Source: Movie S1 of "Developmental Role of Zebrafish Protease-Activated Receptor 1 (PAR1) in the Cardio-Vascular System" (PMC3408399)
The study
The authors use morpholinos (MO) to knock down par1, a G-protein-coupled receptor activated by proteolytic cleavage, in zebrafish embryos, and examine the heart, blood vessels and blood cells. As a specificity test they co-inject par1 mRNA mutated at the morpholino target (MOi, morpholino-insensitive).

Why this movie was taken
It is live imaging of the head region, comparing two conditions side by side. Left: embryo injected with par1 MO plus MOi mRNA (rescue control). Right: embryo injected with par1 MO only. Both are double transgenic: Tg(kdrl:EGFP)s843 marks endothelial cells (green) and Tg(gata1:dsRed)sd2 marks erythroid blood cells (red). Each frame is a projected confocal z-stack (Leica SP5, ×10 objective, zoom 2), taken every 20 min overnight from 34 to 46 hours post fertilization (hpf); 35 frames. No clock is visible in the first and last frames, and no scale is given.

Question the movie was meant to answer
How do the vessels and the blood cells in the head compare over time between an embryo with par1 knocked down and a rescued embryo?

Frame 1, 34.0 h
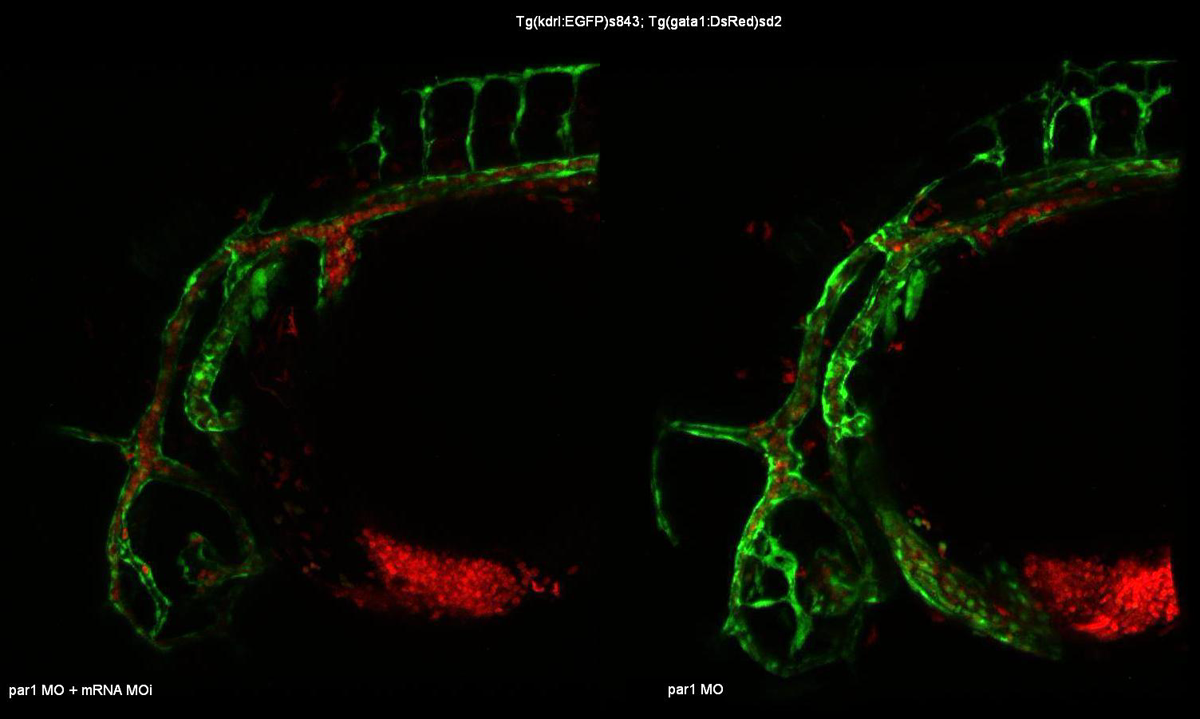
These two embryos hold a young closed circulation: kdrl:EGFP endothelium lines the vessels and the heart (as endocardium), and gata1:dsRed marks the primitive erythroid cells they carry. Normally, at this age, the heart pumps blood through the aortic arches to the head and trunk, and the cardinal veins return it across the yolk to the heart's inflow. PAR1, a receptor switched on when proteases such as thrombin cleave it, influences endothelial behaviour in other systems. Here it is knocked down, and the embryo given morpholino-insensitive mRNA tests whether defects really come from losing par1.

At 34 h both embryos have already built the main head vessels, a vascular ring around the eye and intersegmental vessels in the anterior trunk. Erythroid cells lie inside the head vessels of both, so the knockdown has not prevented vessel assembly or erythroid differentiation. In the rescued embryo they densely fill the head vein and a short branch toward the yolk, probably the common cardinal vein. In the morphant they look sparser along the head vein, and an elongated endothelial tube, probably the endocardium, extends to the blood pool over the yolk. Both embryos have such a pool, so its presence alone does not show failed circulation. Mounting could explain some differences.

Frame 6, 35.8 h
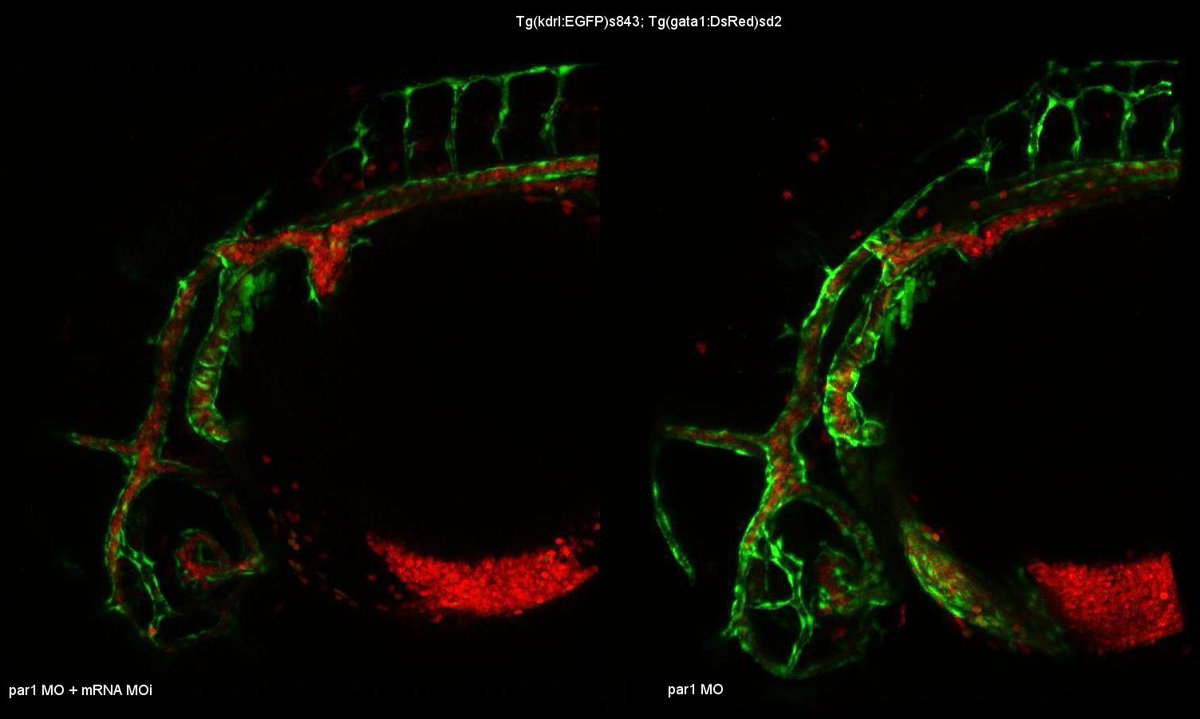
Erythroid cells are gathering in the veins of both embryos, so more blood is waiting to return to the heart. In the rescued embryo they pack the presumed common cardinal vein and extend the yolk pool caudally, where dsRed signal rises by over 40%. In the morphant they now crowd the matching stretch of vein, which weakens the earlier contrast in density, but its yolk pool does not gain signal. Resolvable round cells in both pools suggest slow flow, though snapshots every 20 min cannot measure it. The morphant's presumed endocardial tube now carries more erythroid signal, so cells probably still enter the heart.

Vessel growth continues without par1: the morphant's arching vessel over the midbrain, probably the future mesencephalic vein, steadily lengthens. Erythroid cells appear in the vein at its base, implying an open lumen there. In the rescued embryo they fill more of the vessels inside the eye.

Branched dsRed-bearing cells over the rescued yolk soon disappear from view, while others outside the morphant's head vessels change position. They are probably macrophages, perhaps carrying engulfed erythroid material.

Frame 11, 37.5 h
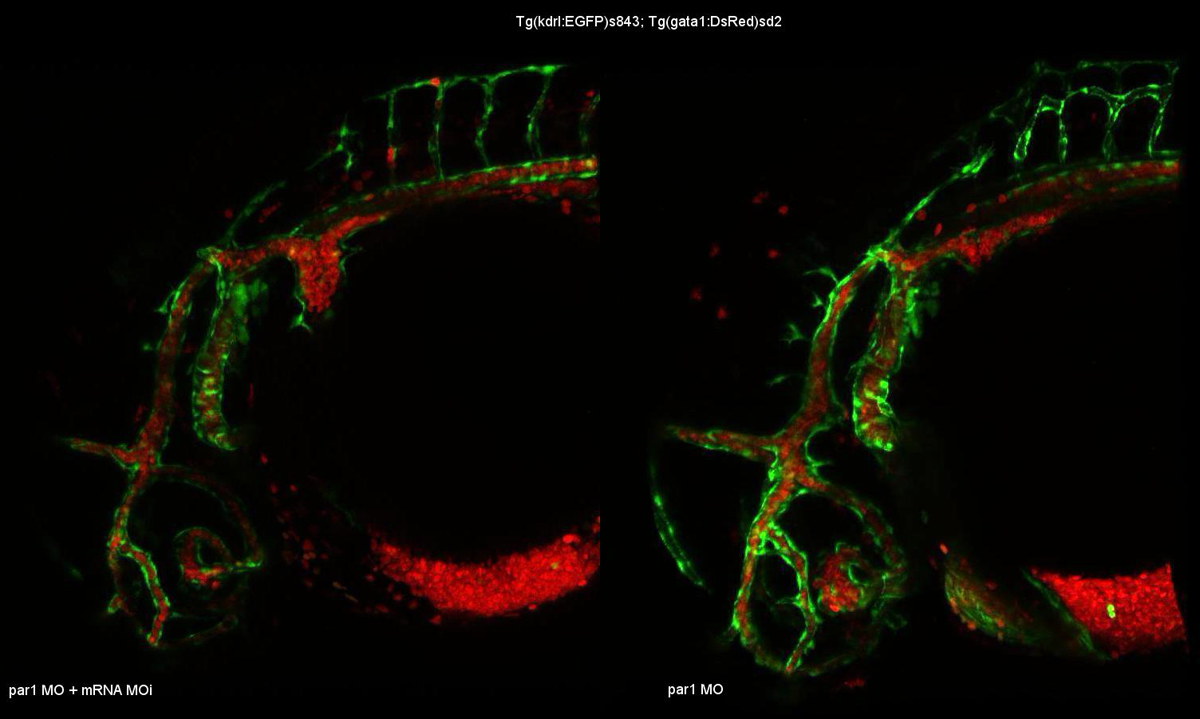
The clearest difference is now in the vein that should return blood across the yolk. In the rescued embryo the presumed common cardinal vein swells and extends further over the yolk, its erythroid cells capped by an endothelial tip. In other work this vein grows by endothelial cells migrating collectively around blood already flowing there. The morphant's erythroid cells instead line up along the vein's yolk side without forming such a branch, though mounting could hide one.

In the morphant's yolk pool, a bright EGFP-positive pair appears by 36.1 h and only creeps along for over an hour. Its two cells stand apart at 37.2 h and touch again by 37.5 h, so they are separate cells that stay close together, perhaps because nearly stationary blood surrounds them. Blood still reaches the head, as erythroid cells fill the morphant's inner eye vessels. Its presumed endocardium shows less signal, perhaps from a shift in position.

Angiogenesis continues: the morphant's head vein sends sprouts toward the brain. In the rescued embryo, dsRed cells appear in or against intersegmental vessels, possibly as these begin to perfuse.

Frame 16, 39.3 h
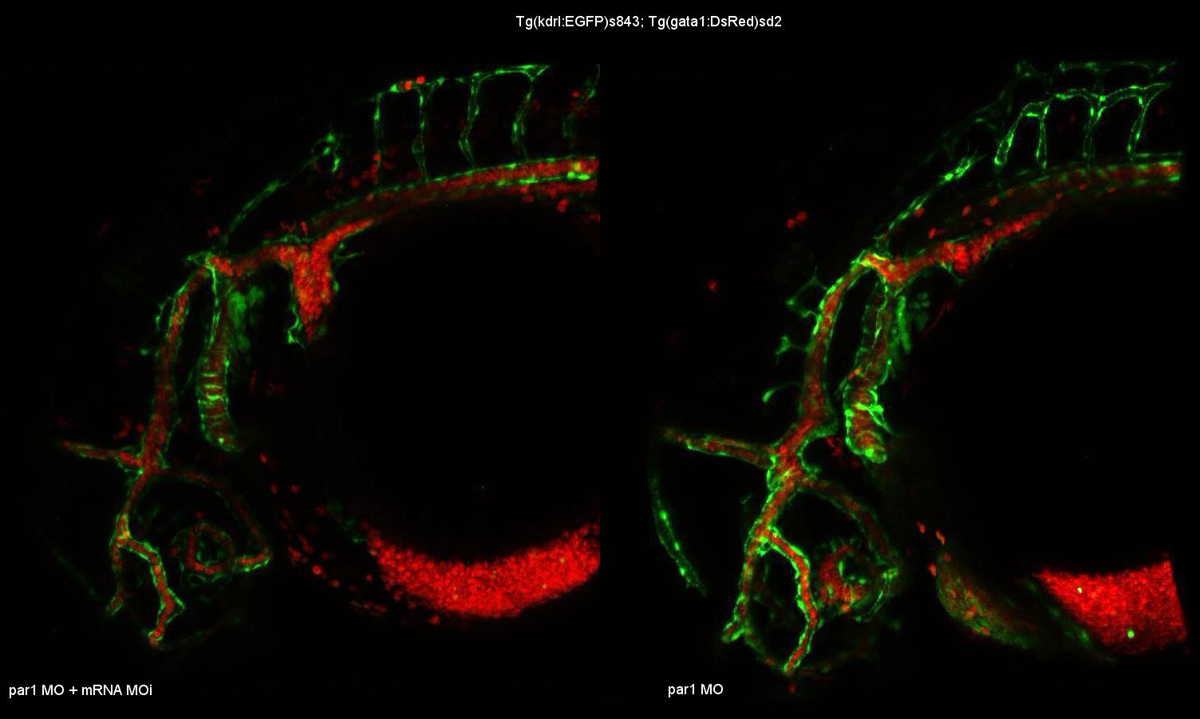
The rescued embryo keeps building its return route: the presumed common cardinal vein pushes farther over the yolk, and erythroid cells follow close behind its endothelial tip. The blood column is roughly 40% longer than at 35.8 h, measured from the vein's own base. It keeps about the same width as at 37.5 h while it lengthens, so endothelium is advancing and blood is filling in behind it, although the movie cannot say whether cell migration or blood pressure leads. In the morphant, erythroid cells still cluster along the vein's yolk side without a comparable outgrowth, which strengthens the case for delayed or misplaced vein growth.

The morphant's yolk pool holds at least three EGFP-bright cells by 38.2 h. Most change place or vanish between frames, so the original pair can no longer be followed. One that appears near the pool's front at 38.6 h then stays put, which suggests local attachment or still blood there.

In the rescued intersegmental region, dsRed cells shift dorsally over tens of minutes, so they are lodged or crawling rather than swept by brisk flow; this weakens my perfusion suggestion. Meanwhile, the morphant's head-vein sprouts lengthen and curve, so angiogenesis continues despite the knockdown.

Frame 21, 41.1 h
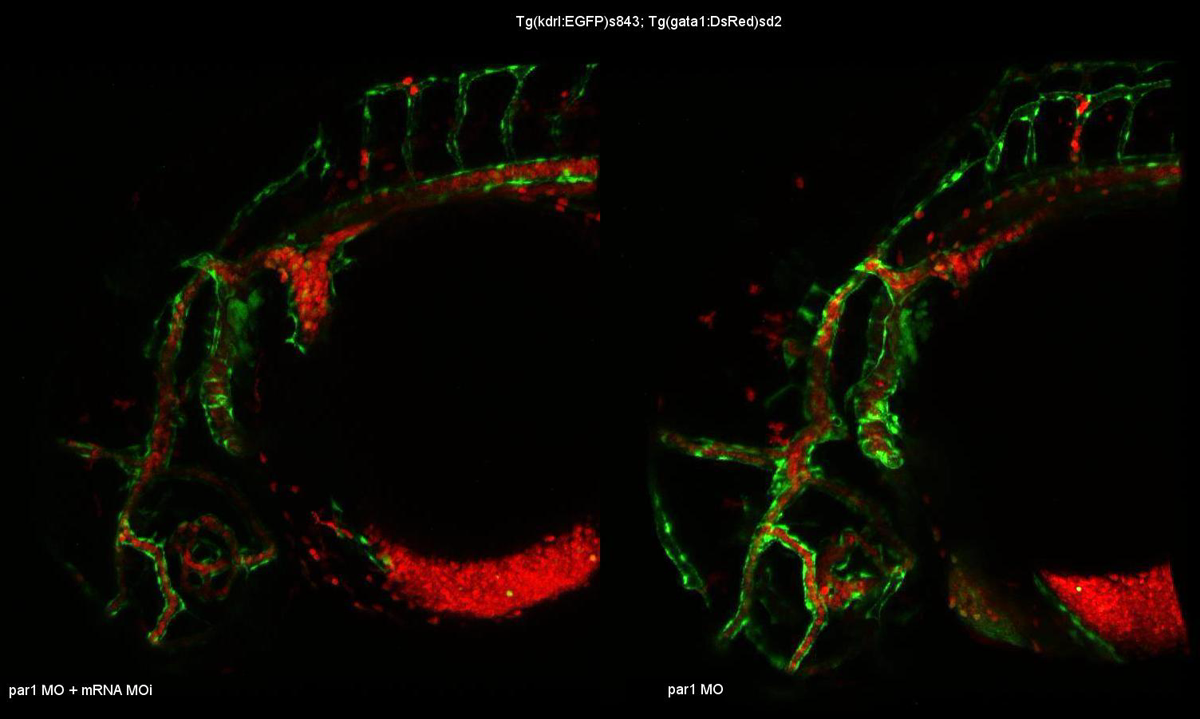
In the morphant, blood reaches a new hindbrain sprout and appears to start escaping. Between 40.7 and 41.1 h one thin sprout of the head vein, probably a developing central artery, becomes a rounded, EGFP-lined pouch containing dsRed signal. A loose patch of dsRed-bearing cells appears just beyond its tip in the same interval. A small leak at the opening sprout is the simplest reading, although recruited macrophages could look similar.

The rescued embryo's return vein pauses: the presumed common cardinal vein holds nearly the same length over the yolk, but its erythroid cells become individually resolvable, probably because they are moving slowly or are less tightly packed. Meanwhile, kdrl:EGFP-positive cells become clear along the front edge of its yolk pool, perhaps endothelium organising near the heart inflow. The morphant already has such a lining bordering its pool, but still no comparable vein branch, so its defect appears selective.

One morphant intersegmental vessel gains faint dsRed signal from about 40.4 h and holds a column of erythroid cells by 41.1 h. This implies an open lumen, although the cells could be lodged. The EGFP-bright cell near the front of the morphant's pool still barely moves, so local attachment or nearly still blood remains plausible. In the rescued eye, erythroid cells trace a fuller ring around the lens.

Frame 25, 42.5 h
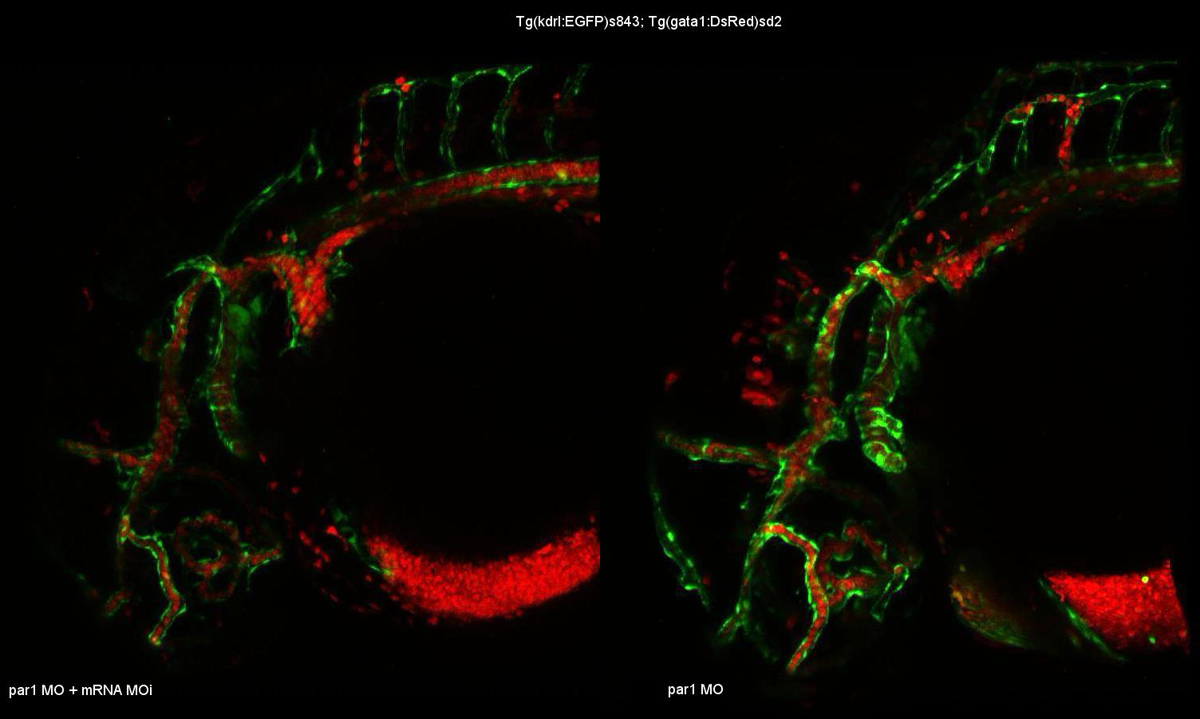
The morphant's intersegmental vessels are becoming a connected channel: erythroid cells confined to one vessel at 41.1 h appear near the top of its neighbour by 41.8 h. By 42.5 h they line the dorsal longitudinal vessel joining the two. Its lumen is therefore open, and some cells move along it, though probably slowly or intermittently. In the rescued embryo, cells string along its first intersegmental vessel.

The suspected leak over the morphant's hindbrain persists and then grows. The loose dsRed patch beside the swollen sprout keeps about the same area until 42.1 h, when its cells spread out, and its area nearly triples by 42.5 h as a bright cluster of mostly rounded cells forms. Escaping erythroid cells explain this better than macrophages alone, but the vessel walls show no visible break. The rescued embryo's matching hindbrain sprout also takes up dsRed signal from about 41.4 h, yet no patch forms outside it, so opening of these sprouts need not cause leakage.

The morphant's EGFP-bright yolk cell, nearly still for over two hours, shifts after 41.1 h and none is visible at 42.1 h, so any attachment was temporary. Bright cells in the rescued pool change position between frames too, so neither pool is wholly stagnant. The rescued return vein stays the same length, while the morphant has only a short, blood-filled stub there.

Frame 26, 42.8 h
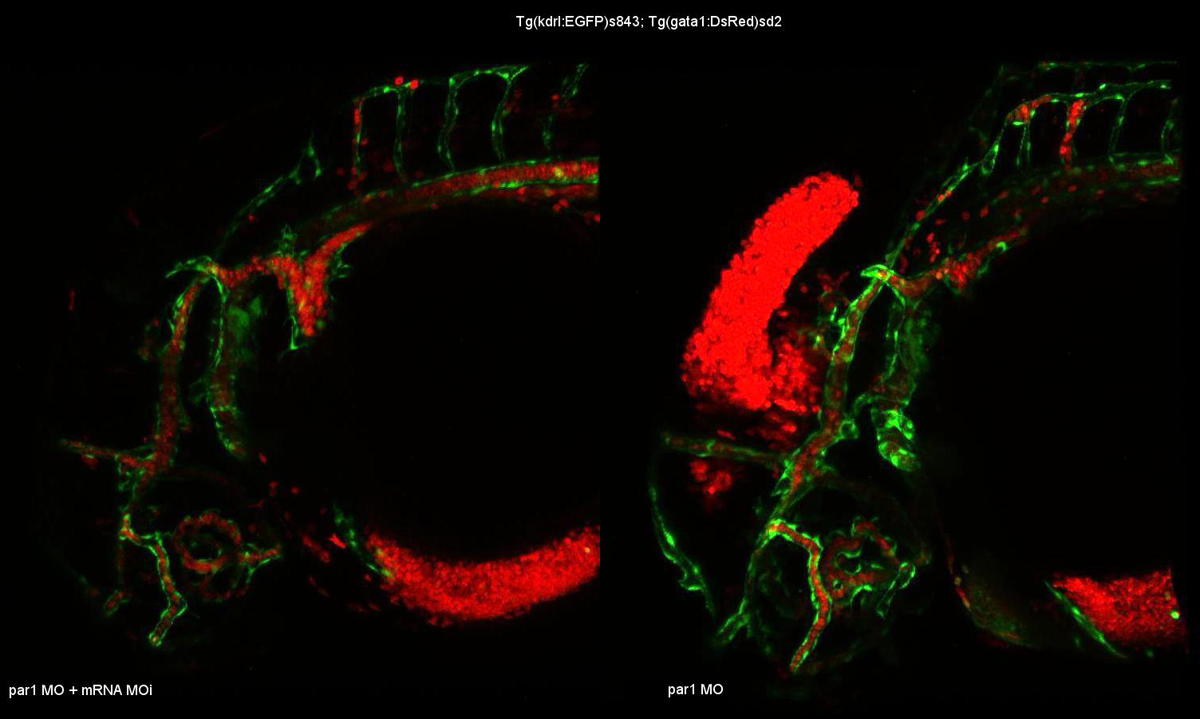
The morphant is bleeding into its brain. Within 20 minutes, hundreds of visible, tightly packed round erythroid cells, with probably many more beneath, form a smooth-edged mass over the hindbrain, with no kdrl:EGFP lining. They have probably escaped into the hindbrain ventricle, whose walls would give the mass its shape, and a looser spill reaches the midbrain. The mass appears where loose dsRed cells had collected beside the swollen hindbrain sprout, so that sprout is the leading candidate for the source, although the rupture itself is not visible.

The blood comes out of the circulation: the morphant's yolk pool loses about a quarter of its dsRed signal in this one interval and its venous stub empties too, while the rescued pool is unchanged. The head vein and its branch between hindbrain and midbrain move away from the hindbrain by roughly two erythroid-cell widths, whereas the eye and trunk vessels hardly move, so the filling cavity probably pushes them aside. Filling this fast suggests that a working heart was driving blood under pressure.

In mice, many embryos lacking PAR1 bleed and die in midgestation, and restoring it in endothelium protects them, so weak vessel walls are plausible. Thrombocytes normally begin circulating later, making a thrombocyte defect less likely. The rescued embryo shows no bleed, though this is one embryo per condition, and about 10% of wild-type zebrafish embryos bled in the brain by 52 hpf in one study [PMC6550036].

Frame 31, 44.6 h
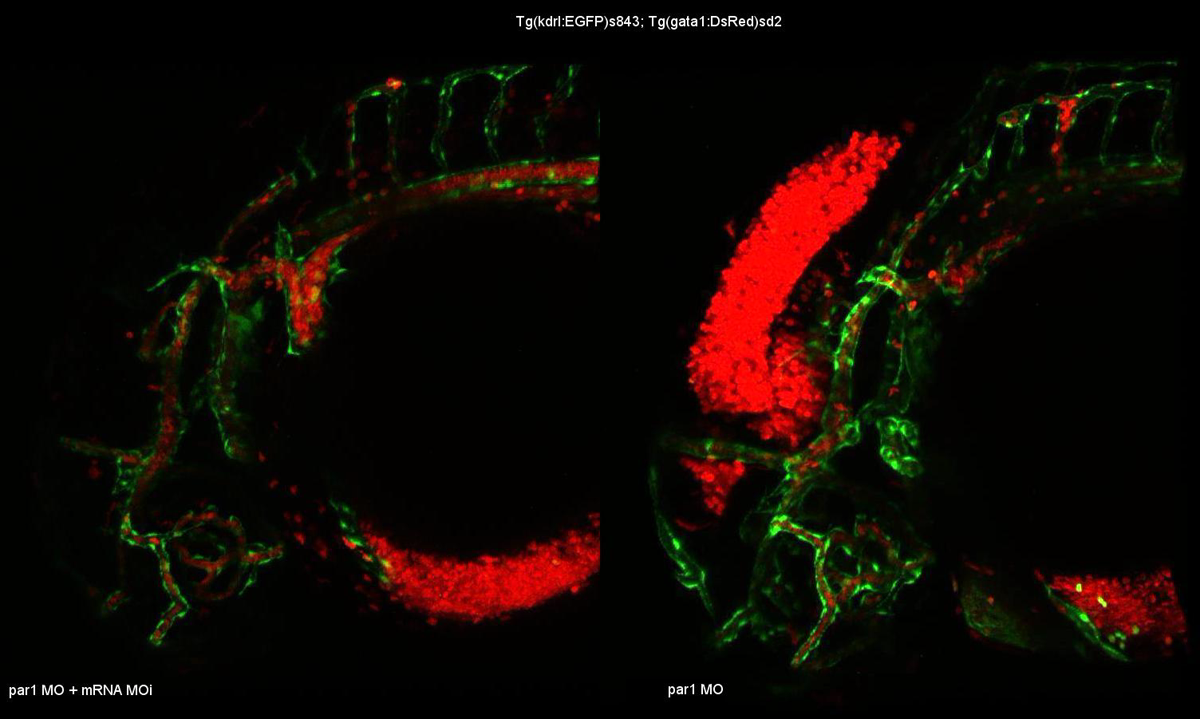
The morphant's main hemorrhage has largely stopped, while escaped blood is still being redistributed. The hindbrain mass spreads farther caudally until about 43.5 h, then keeps nearly the same outline, with looser cells at its caudal tip. The smaller midbrain spill keeps growing until 44.6 h, roughly doubling, either by spread from the hindbrain or by slow continued leakage. The yolk pool fits a short burst: it falls to about 60% of its pre-bleed signal by 43.2 h and then levels off. The breach may have sealed or lost its driving pressure in a confined ventricle; clotting is possible but cannot be seen. A persistent cleft separates the smaller hindbrain lobe, suggesting a tissue boundary. Erythroid cells still occupy the head vein. In the trunk, the front end of the dorsal longitudinal vessel loses most of its cells, but the neighbouring intersegmental vessel keeps its column, so those cells may be lodged. A few elongated dsRed-bearing cells near the mass and head vein may be macrophages.

The rescued embryo meanwhile extends perfusion: from 43.9 to 44.6 h, erythroid cells fill the vessel running from its head vein toward the trunk, and a hindbrain loop carries them without spilling.

Several EGFP-bright cells appear in the morphant's yolk pool by 44.6 h. They could be detached endothelium or newly released blood progenitors, which also arise from kdrl-expressing endothelium.

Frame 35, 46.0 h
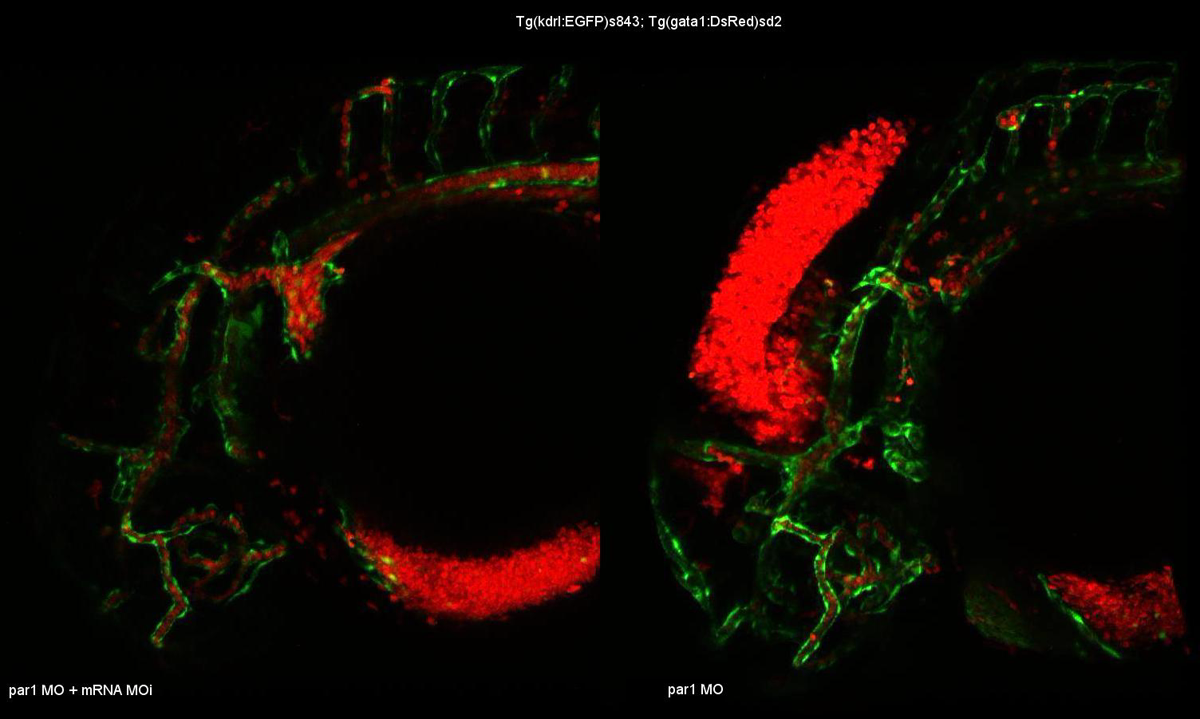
The morphant's bleed has stabilised, and its circulation carries on with fewer cells. The hindbrain mass keeps nearly the same outline for 80 minutes, so little new blood is escaping, yet the erythroid cells stay round and packed with no visible clearance. Only the smaller midbrain spill thins, perhaps because its cells disperse or move out of view. Sparse erythroid cells still occupy the head vein and eye vessels. The clump in one intersegmental vessel breaks into a loose file, while cells collect in the rounded front end of the dorsal longitudinal vessel, so blood still reaches the trunk. The EGFP-bright yolk cells are mostly gone by 45.3 h, which favours passing cells over attached ones.

The rescued embryo remains free of bleeding, and by 46.0 h erythroid cells fill its first intersegmental vessel. Its return vein persists, while the morphant never forms a comparable branch. Together, this suggests that PAR1 supports vessel integrity and return-vein growth rather than initial vessel assembly, though one embryo per condition cannot prove it.

